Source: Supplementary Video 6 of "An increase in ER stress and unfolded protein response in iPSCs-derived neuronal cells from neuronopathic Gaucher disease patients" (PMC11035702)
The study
The authors make neuronal cultures (neurons with some glia) from induced pluripotent stem cells of a healthy volunteer (control) and two patients with type-3 Gaucher disease (GD3-1 and GD3-2, homozygous GBA1 L444P), and compare calcium handling, stress markers and cell death.

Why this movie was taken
It is one of six calcium recordings. Live cells are loaded with the calcium dye Fluo-8 (grey, brighter when intracellular calcium rises) and filmed by confocal microscopy while 10 mM caffeine, a ryanodine receptor agonist, is added. In some recordings, cells were first treated for 30 min with 40 µM cyclopiazonic acid, a SERCA pump inhibitor, to deplete endoplasmic reticulum calcium. The movie has no descriptive caption; from file order it is probably GD3-2 cells pretreated with cyclopiazonic acid, but this is unsure. Single panel; the stated recording rate is 2 frames per second (about 163 s if all frames are kept). Caffeine timing and scale are not given.

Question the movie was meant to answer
Does intracellular calcium change during the recording with caffeine, and if so in which cells, when and how much?

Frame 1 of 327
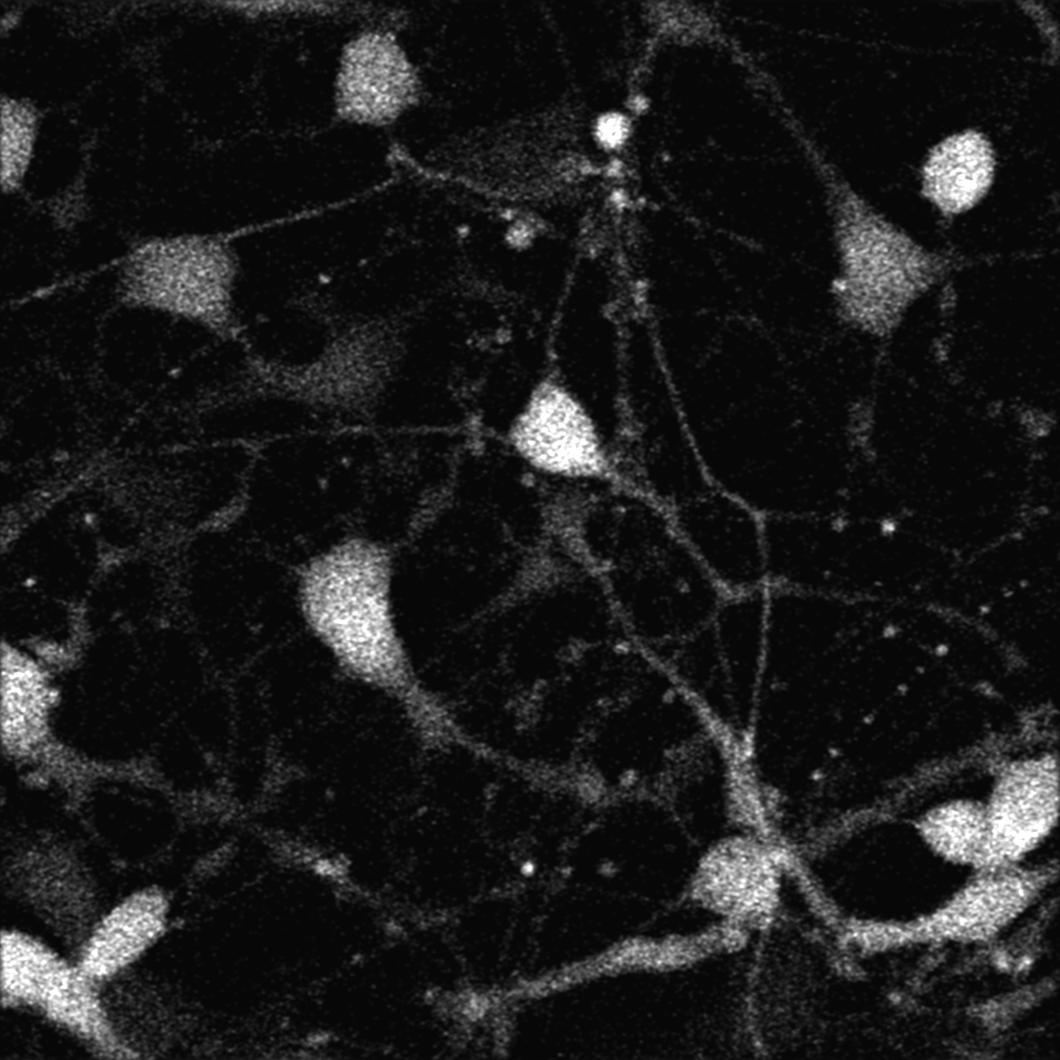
These neurons, grown from induced pluripotent stem cells with some glia, normally hold cytosolic calcium near 100 nM while SERCA pumps load the endoplasmic reticulum to levels thousands of times higher. Ryanodine receptors release that store, and caffeine opens them by making them more sensitive to calcium. In GBA1-mutant cells glucosylceramide builds up, and work in other neuronal models links this to exaggerated ryanodine receptor release. If these cells did receive cyclopiazonic acid, passive leak should have drained the store, so caffeine should release little; a large rise would point to incomplete depletion or calcium from elsewhere.

The culture starts as a connected network: compact, rounded or tapering somata send out thin branching neurites, some beaded, which converge into bundles beside a soma. Broader, dim cells between them are probably glia or cells out of the focal plane. Fluo-8 fills the somata fairly evenly, but its brightness differs widely from cell to cell. Since the dye reports at a single wavelength, a bright soma may have higher calcium, more dye or simply more thickness, so each cell must serve as its own baseline. The small bright spheres along one neurite tract could be swellings or blebs from stressed cells. One frame cannot show whether any cell is active.

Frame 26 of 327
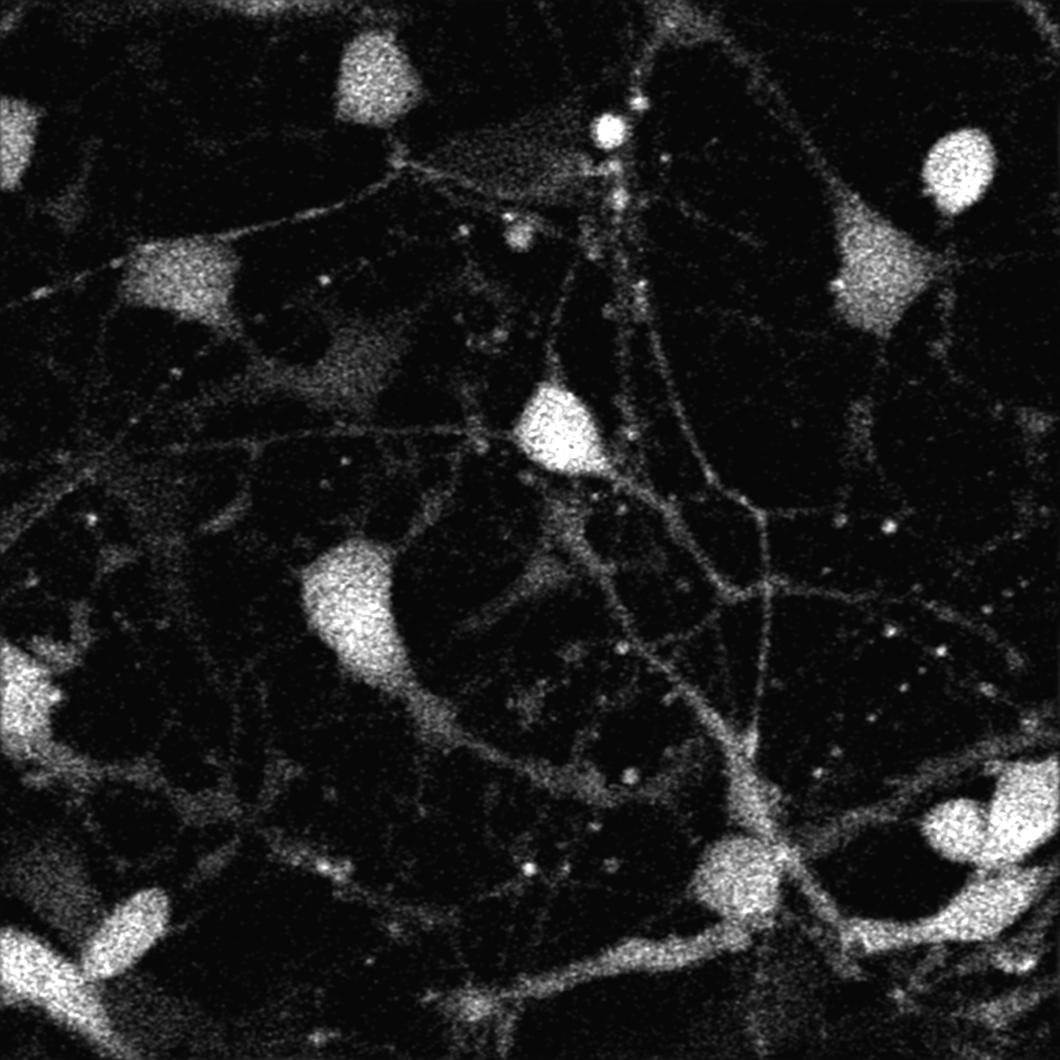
The neurons hold a steady resting calcium level for the first 25 frames, about 12 s: each well-defined soma keeps its own Fluo-8 brightness to within about 1 to 3 percent, and no rise spreads along a process or between neighbours. Calcium entry and leak are therefore roughly balanced by removal. If SERCA is blocked, the plasma-membrane pump and sodium-calcium exchanger probably do most of that work, and store calcium released during pretreatment has largely been cleared already. The network is also quiet: burst firing usually raises somatic calcium for a second or more, long enough to detect at this rate, although single spikes could be missed.

The quiet ends at frame 26. Within one frame Fluo-8 rises about 13 to 15 percent in the triangular and upper-left neurons and 5 to 9 percent in the central, tapering and top neurons, while cells near the lower edge have barely changed. The thin neurites are only beginning to thicken in places. A step this sudden could be a small calcium entry, but solution reaching the cells and changing their focus or shape would look the same. Frames 1 to 25 can serve as each cell's baseline.

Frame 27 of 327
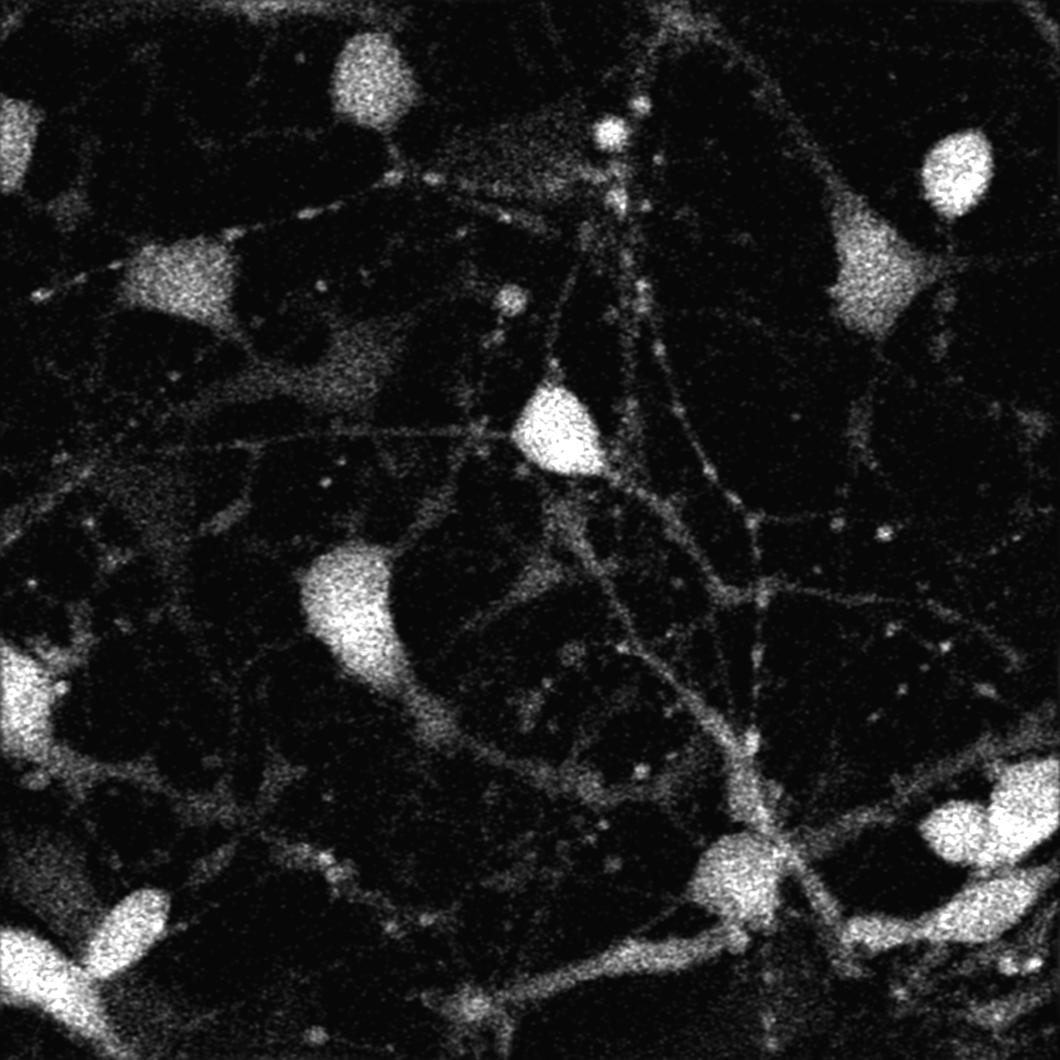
The culture has just been disturbed, most likely by added solution: thin neurites bead, loose material is swept along and Fluo-8 steps up in the somata. Processes that were nearly smooth, including the one arching past the upper-left somata and the branch descending from the sphere-studded tract, now carry spaced swellings joined by thinner segments. A loose sphere jumps about two-thirds of a soma width toward the central neuron within one frame. The somatic step that began a frame earlier now includes the lower cells, so most somata sit about 6 to 17 percent above baseline.

The brightening and the first neurite swellings were already starting in frame 26, so this is one continuous event and not a gap in the recording. Mechanical stress can bead neurites this fast: in cultured hippocampal neurons, a puff of plain buffer induces axonal varicosities within 5 s, and calcium entry through TRPV4 channels has been proposed as the trigger (PMC7886671). A brief calcium entry is therefore one possible reading of the somatic step. A change of focus, shape or volume is another, because all cells step together within two frames. If the solution carried caffeine, store release should follow later as a slower, larger rise.

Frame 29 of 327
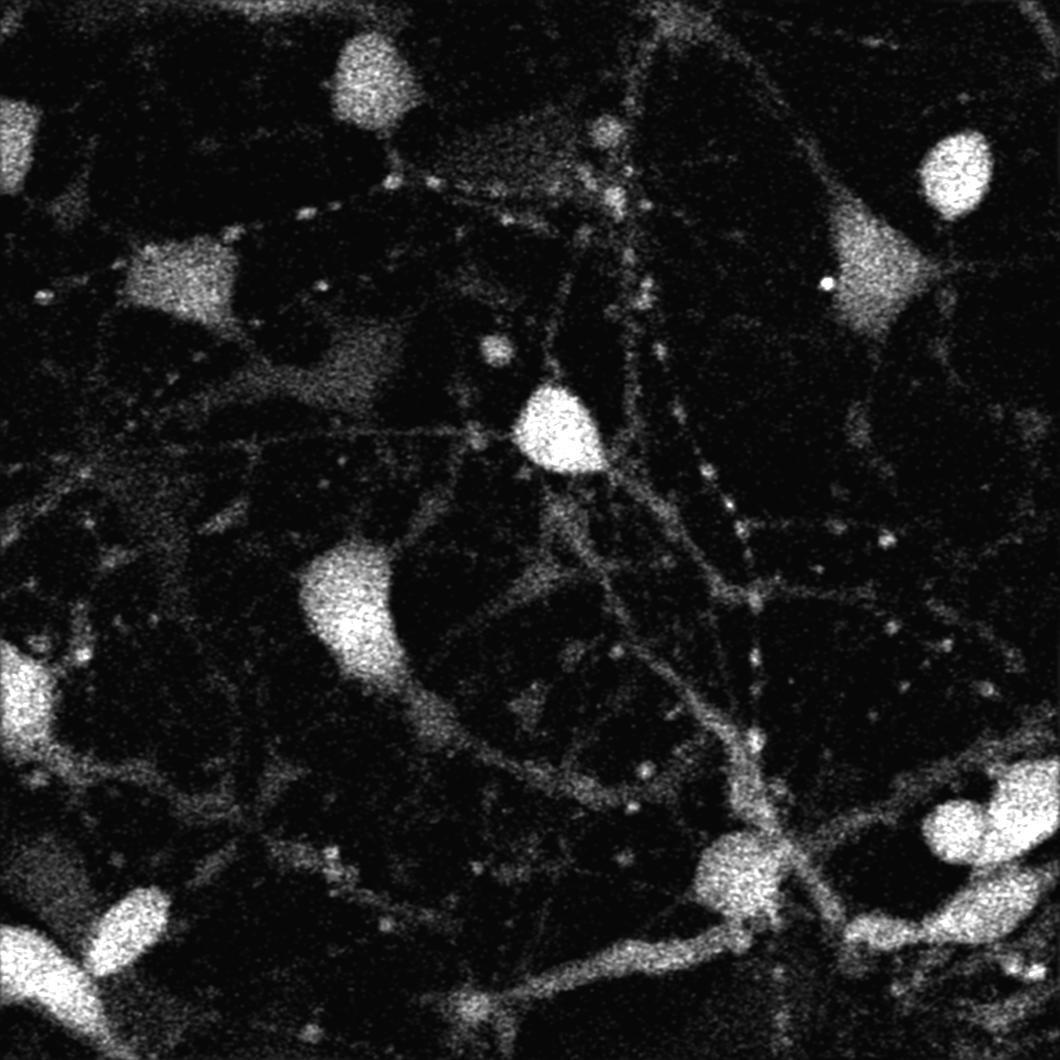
The thin neurites bead further while the somata stay on their raised Fluo-8 plateau, mostly 5 to 17 percent above baseline. Along the branch descending past the central neuron, dye-filled cytoplasm collects into discrete swellings as the links between them thin. The branch as a whole keeps its total dye signal, so this is redistribution along the tube and not loss. Membrane tension pulling a tube with a weakened cytoskeleton into pearls would explain it. No wave starts in a neurite, and the somata do not climb further as they would if stores were emptying.

A compact spot that already lay on the edge of the triangular neuron now moves outward and stands clear of the cell. It is probably a bleb or an attached vesicle. The large bright sphere on the studded tract loses about half of its signal in two frames while keeping its outline; dye leaking from a ruptured bleb or dead cell would do this, and so would lifting out of focus. The loose sphere above the central neuron keeps drifting toward it by smaller steps, as expected if fluid motion is dying down.

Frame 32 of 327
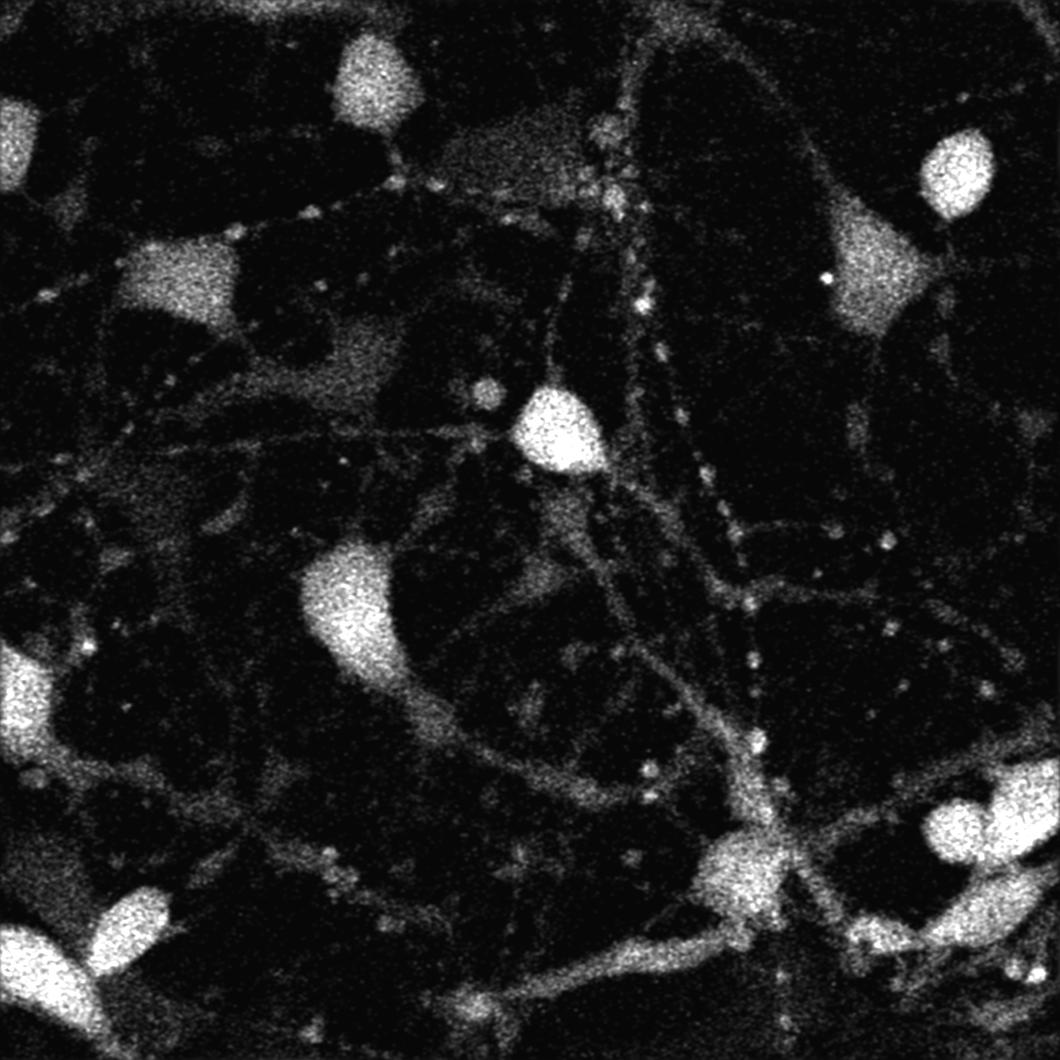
The somata hold their raised plateau: the central, tapering and triangular neurons and the cells around the bundle stay about 7 to 15 percent above baseline, with no further climb. An emptying store would normally keep raising calcium over several seconds, so this flat step does not yet look like caffeine release. A broad, dim cell beside the studded tract, probably glial, gains more, about 35 to 70 percent of its small signal between frames 29 and 32. That could be a real calcium rise in a flat cell, or the cell moving into the optical section.

Beading has stopped progressing. Along the branch descending past the central neuron, the swellings keep their order and spacing while the neurite shifts slightly, and total dye in its lower stretch is still not lost. The loose sphere slows and settles near the central neuron's side process. Its decaying motion shows a fluid disturbance dying away over about 3 s, as after a solution addition. The triangular neuron's spot stays just outside its edge, as expected for an attached bleb or vesicle.

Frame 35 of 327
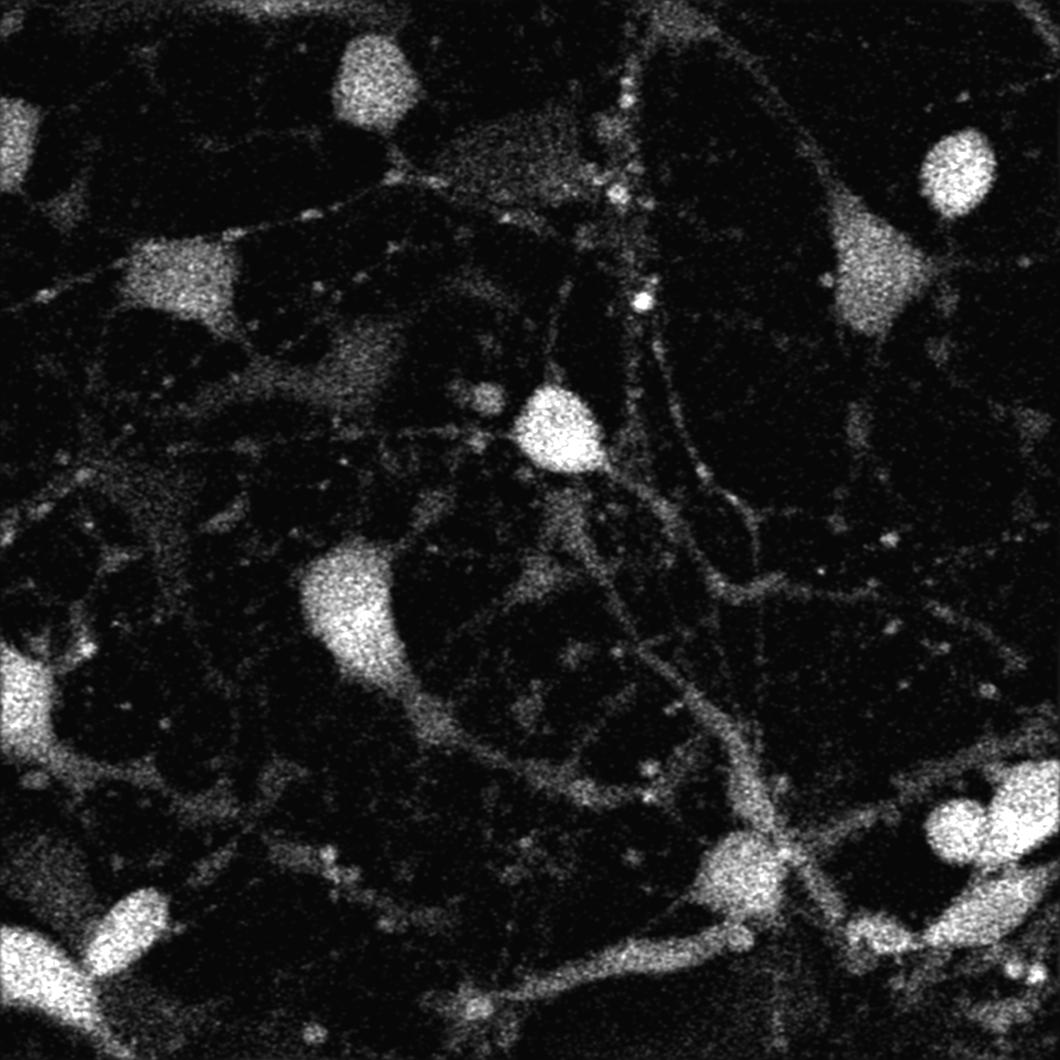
The beaded branch drops out of view while the somata begin to come off their plateau. In the lower stretch of the branch descending past the central neuron, the swellings vanish over frames 33 to 34, about 1 s, leaving a faint thread. Total dye signal there, conserved throughout beading, falls to roughly half. Cytoplasm flowing back into the links would keep the total, so most of this branch has probably lifted or slid out of the optical section, or emptied. In puffed hippocampal axons, varicosities need more than 20 minutes for half recovery (PMC7886671), which also argues against true repair in a second.

Fluo-8 falls by about half of its gain within one frame in the central, top-right and lower-left cells, but not in the triangular neuron. A simultaneous drop in separated cells points to a shift in focus or cell position more than to calcium pumping. The arching process beside the upper-left somata still carries beads, and beads become clearer at the top of the sphere-studded tract. The triangular neuron's spot fades. No caffeine-like rise is detectable.

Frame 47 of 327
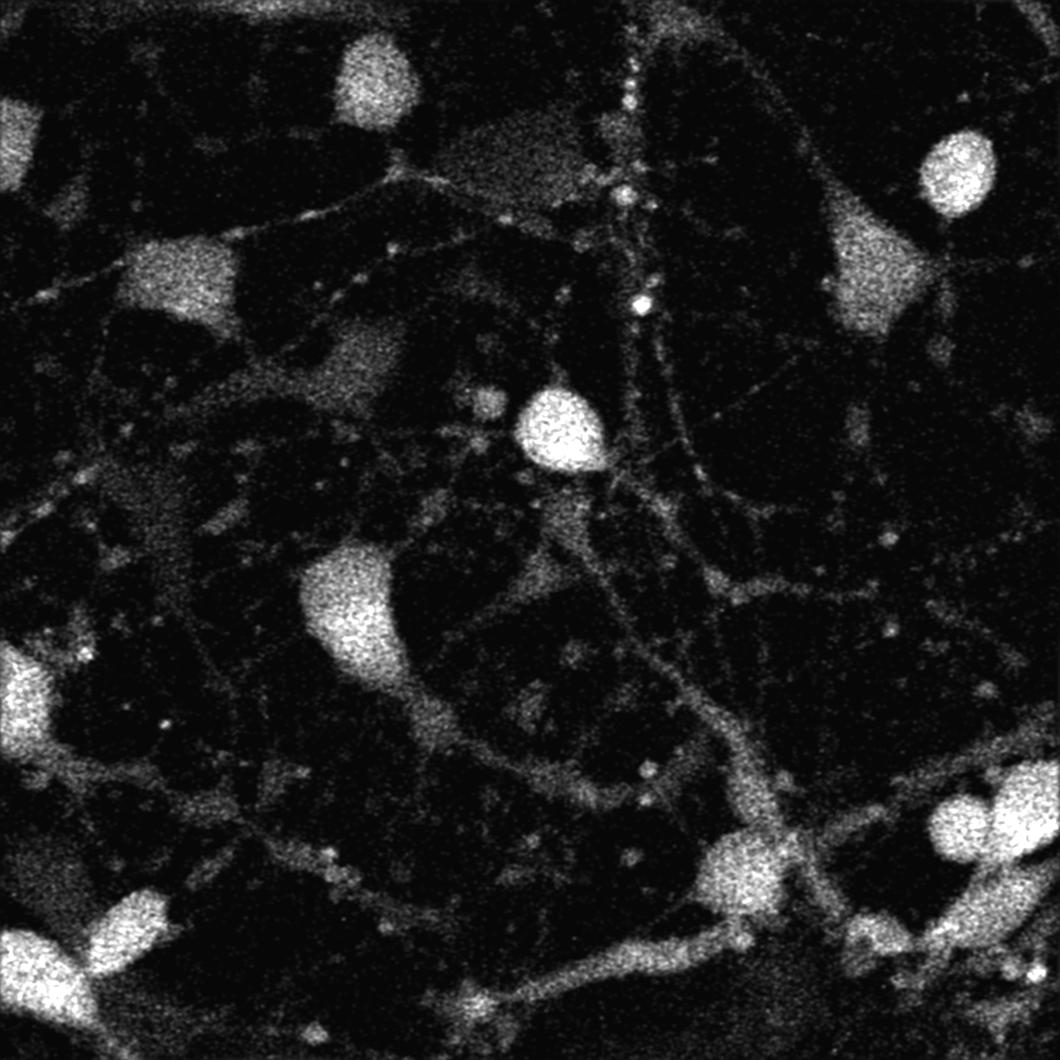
The neurons drift back toward their resting Fluo-8 level over these 6 s. The central and bundle somata are now about 5 percent above baseline, the top-right and tapering neurons within about 2 percent, and the triangular and upper-left neurons still about 8 percent above. Removal therefore exceeds any entry, or the cells are relaxing in shape after the disturbance. By now, roughly 10 s after the disturbance, a loaded store exposed to caffeine should be emptying into the cytosol, yet no soma turns upward and no rise travels along the neurites.

The thin processes change gradually and in opposite directions. The lower end of the branch descending past the central neuron stays faint where it meets that neuron's main process, and the central neuron's side process dims. Meanwhile, a beaded neurite near the upper-left somata becomes clearer. Retraction or calcium loss would hardly do both at once, so the culture is probably also settling slightly through the focal plane.

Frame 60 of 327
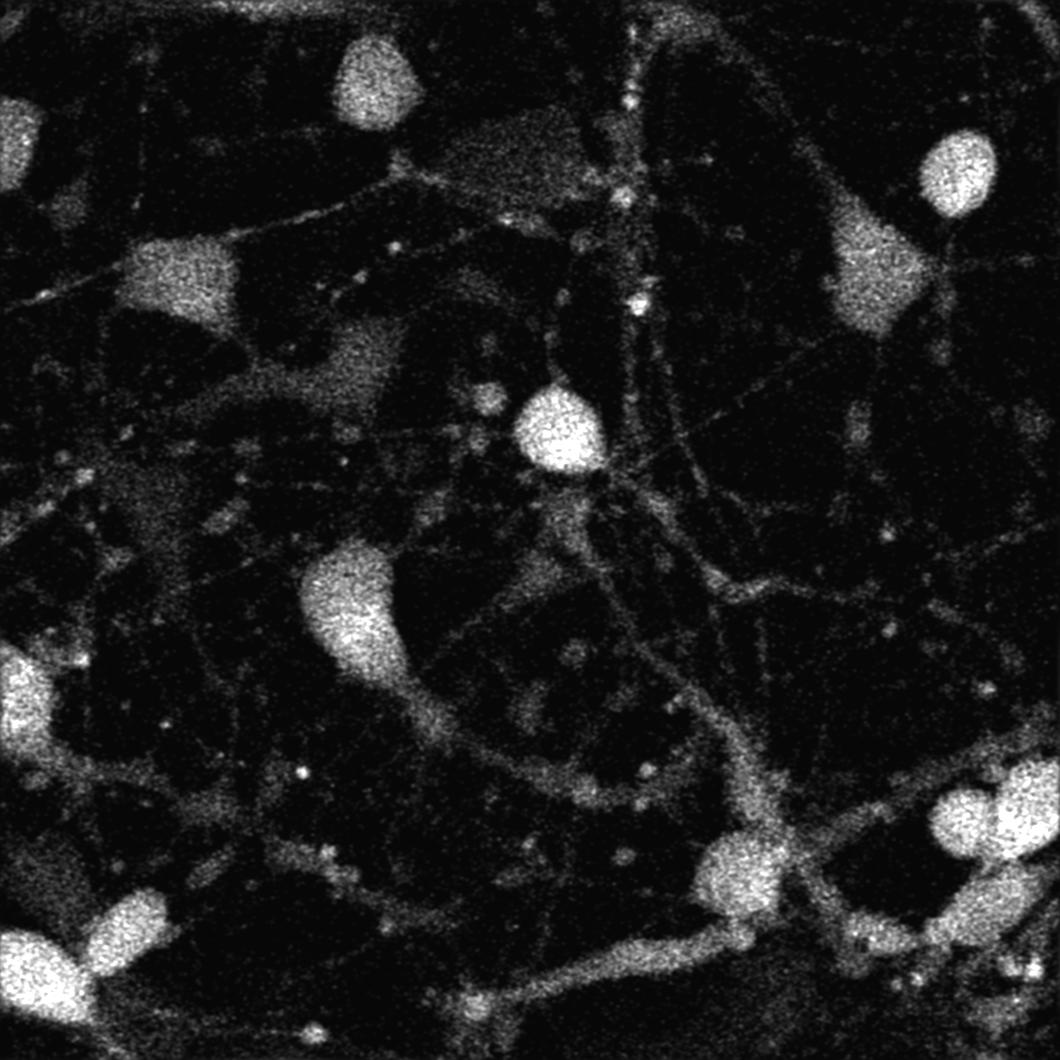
The neurons still show no caffeine-like rise at about 30 s of recording, some 17 s after the disturbance, and most somata keep sinking toward their resting Fluo-8 level. The central, triangular and bundle neurons are about 4 to 6 percent above baseline and the tapering neuron is just below it. In two companion recordings, probably the patient lines given caffeine without the inhibitor, a similar small step at addition was followed after about 10 s by a rise that exceeded 25 percent in over two-thirds of cells. That delayed phase is missing here.

Some somata are rounding instead. The small cell beside the bright pair near the bundle loses elongation, with its length-to-width ratio down about 17 percent and its outline slightly larger, and the central soma also becomes rounder. Slow swelling or loosened attachment would do this without calcium release. The arching process near the upper-left somata becomes smoother, with fewer swellings along a continuous thread, so some beads do relax. Fine vertical threads emerge between the central neuron and the bundle; growth over such distances in seconds is implausible, so they have probably come into focus.

